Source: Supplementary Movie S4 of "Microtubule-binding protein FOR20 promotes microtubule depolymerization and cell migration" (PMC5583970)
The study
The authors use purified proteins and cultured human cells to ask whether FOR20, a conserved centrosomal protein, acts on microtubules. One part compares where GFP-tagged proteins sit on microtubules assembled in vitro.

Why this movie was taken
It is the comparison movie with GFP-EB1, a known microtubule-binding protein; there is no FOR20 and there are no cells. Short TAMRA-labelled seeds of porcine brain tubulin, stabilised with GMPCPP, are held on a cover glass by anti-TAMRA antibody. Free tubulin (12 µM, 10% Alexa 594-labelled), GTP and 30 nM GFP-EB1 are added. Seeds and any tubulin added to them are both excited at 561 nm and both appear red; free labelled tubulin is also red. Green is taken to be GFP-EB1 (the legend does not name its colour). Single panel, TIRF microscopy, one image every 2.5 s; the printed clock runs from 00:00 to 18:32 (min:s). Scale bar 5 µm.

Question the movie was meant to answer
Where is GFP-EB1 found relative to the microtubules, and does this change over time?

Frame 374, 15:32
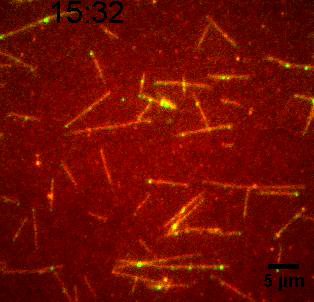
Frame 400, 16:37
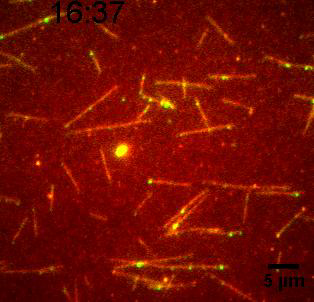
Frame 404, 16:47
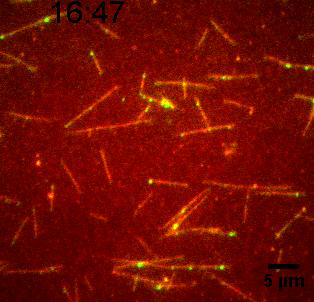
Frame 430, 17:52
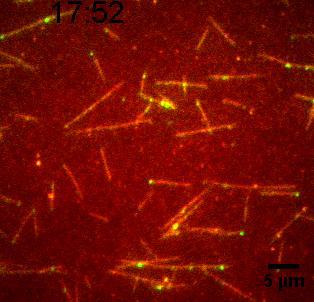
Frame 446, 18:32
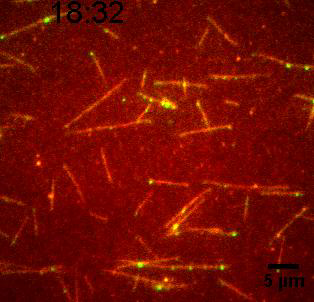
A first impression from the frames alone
A GFP-EB1 body lands on the lattice, moves to the tip, then follows both growth and shrinkage. Seen: a bright body appears within one frame (16:35) about 1.5 µm behind the tip and sits at the tip by about 17:30. It advances with the tip for about 1.5 µm, then moves back with it when the end shortens by about 1.3 µm near 18:25, dimmer but present. Known: EB1 on a growth cap exchanges within seconds and should vanish at catastrophe. Inference: a multivalent EB1 cluster or small condensate can hold on to an end in both states, as a passive tip coupler. The same end earlier carried a weaker signal during growth, so cap tracking and carrying may both occur on one end.

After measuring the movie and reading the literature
EB1 clumps swept back by collapsing microtubule ends
Two bright clumps in the GFP-EB1 channel were each dragged back when a microtubule end collapsed, and one of the two was then carried forward about 1.6 µm by the regrowing end.

What makes these bodies move is untested: no bleaching, dose, salt or aggregate-free control exists. What can be settled is what moved and when.

EB1 prefers the cap of a growing microtubule, so a bright body that goes back with a collapsing end is worth checking. The first reader's body is real. It appears within one 2.5 s frame, next to the seed, and stays nearly still for 40 s while the tip ahead shrinks and regrows. It then slides 1.2 µm in 20 s and reaches the tip. The reported 1.5 µm advance with the growing tip is mostly this slide; true co-advance is about 0.17 µm, with faint signal ahead of the body. When the end collapses, the body goes back 1.07 µm in two frames and stops near the seed. It is not dimmer. The track is continuous.

A second body waits behind another tip, is pushed back 0.70 µm by the collapsing end, and then rides the regrowing end for about 1.6 µm. It dims as it goes and its identity is uncertain after frame 315. A spot at the crossing microtubule, probably the same body, stays there at the next collapse. In all, 2 of 2 bodies were swept back, in 2 of 3 encounters, and 1 of 2 clearly rode growth.

The likeliest cause is a large EB1 particle that holds the lattice loosely and is swept by the collapsing end. Clumps drift through the field when the first body lands, so aggregation is a plain possibility. Red signal moves with the first body, from video compression or from bound tubulin. The end did not collapse more slowly than in earlier body-free collapses, so no mechanical coupling is shown.

I also tested whether EB1 generally gathers at shrinking ends. Green often rises, but the tip-to-lattice ratio rose in only 2 of 9 collapses, so I do not claim it.

Eight lines in the GFP-FOR20 movie show no riding body; no other movie has EB1. The source text, Figure 5 and the supplement do not mention the event. The nearest EB1 assay reported no bright foci on depolymerising ends, while NDC80 oligomers, yeast +TIP bodies and EB-linked membranes show the general principle. What remains new is two examples with EB1 as the only added end-tracker, of unknown composition.

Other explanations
1. Ordinary EB1 at the end, about 12% as full explanation. Green is visible at this same end in body-free collapses: peak 88-97 in frames 220-222 and up to 200 near the seed at frame 224, against 41-91 in frames 212-218. But the tip/lattice green ratio rose from growth to collapse in only 2 of 9 collapses (P, K) and fell in 7 of 9, so tip-specific enrichment during collapse is not shown; lattice and tip brighten together, as focus height or local EB1 release would give. It cannot explain landing, waiting and sliding, but may add to the brightness after retreat.
2. Body leaves and a new tip signal replaces it: about 4%. Body 1 is continuous; exchange of molecules inside it is untested.
3. Body is a short seed fragment or the end of an overlapping second microtubule: about 8%. Two microtubules do overlap near here, and red moves with the body. Against: the red microtubule already extended to x about 237 while the body was at 231, and the slide (3.6 µm/min) is faster than the growth seen here.
4. Drift, splice or focus artefact: about 3%; steady reference spots and no repeated frames.
5. Motor transport: about 3%; no motor is listed in the assay.

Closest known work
Nearest: PMC2761489 (passages opened): EB1-GFP at 50 nM, 12 µM tubulin, GMPCPP seeds. Same kind of assay; it says bright EB1-GFP foci were not observed at ends during depolymerization. What is left as new: two examples of large EB1-channel particles being swept back.
PMC9859758 (passages opened): yeast Kar9-Bim1-Bik1 body persists on growing and shrinking ends in cells. Same behaviour, but three proteins and in vivo.
PMC5940359 (passages opened): NDC80 oligomers, not monomers, follow shortening ends and slow them. Same principle; slowing is not shown here.
PMC7090928 (passages opened): EB3 plus an MTLS peptide; membranes slide and catch up with tips, and shrinking ends pull; EB3 itself did not accumulate at shrinking ends. It infers that any diffusible strong lattice binder might couple to shrinking ends, which predicts the present case.
PMC12661437 (passages opened): EB1 and EB3 condensates; no tip riding in the passages read.
PMC9859754 (passages opened): Mal3/Tea2/Tip1; no shrinking-end result in the passages read.
PMC6398475 and PMC10883673 (search abstracts only).

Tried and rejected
Repeated-frame and drift checks found no artefact. Automatic spot linking did not isolate mobile bodies. Red-threshold tip finding failed at several ends and for body 2, so those columns were not used. General EB1 enrichment at shrinking ends was tested and not supported: the tip/lattice ratio rose in 2 of 9 collapses. Diffusion versus directed sliding of body 1 in frames 416-424 cannot be decided from one run. Earlier statement that body 2 rode 2.25 µm to the crossing microtubule was narrowed to 1.6 µm because the track is weak at frames 316-320.

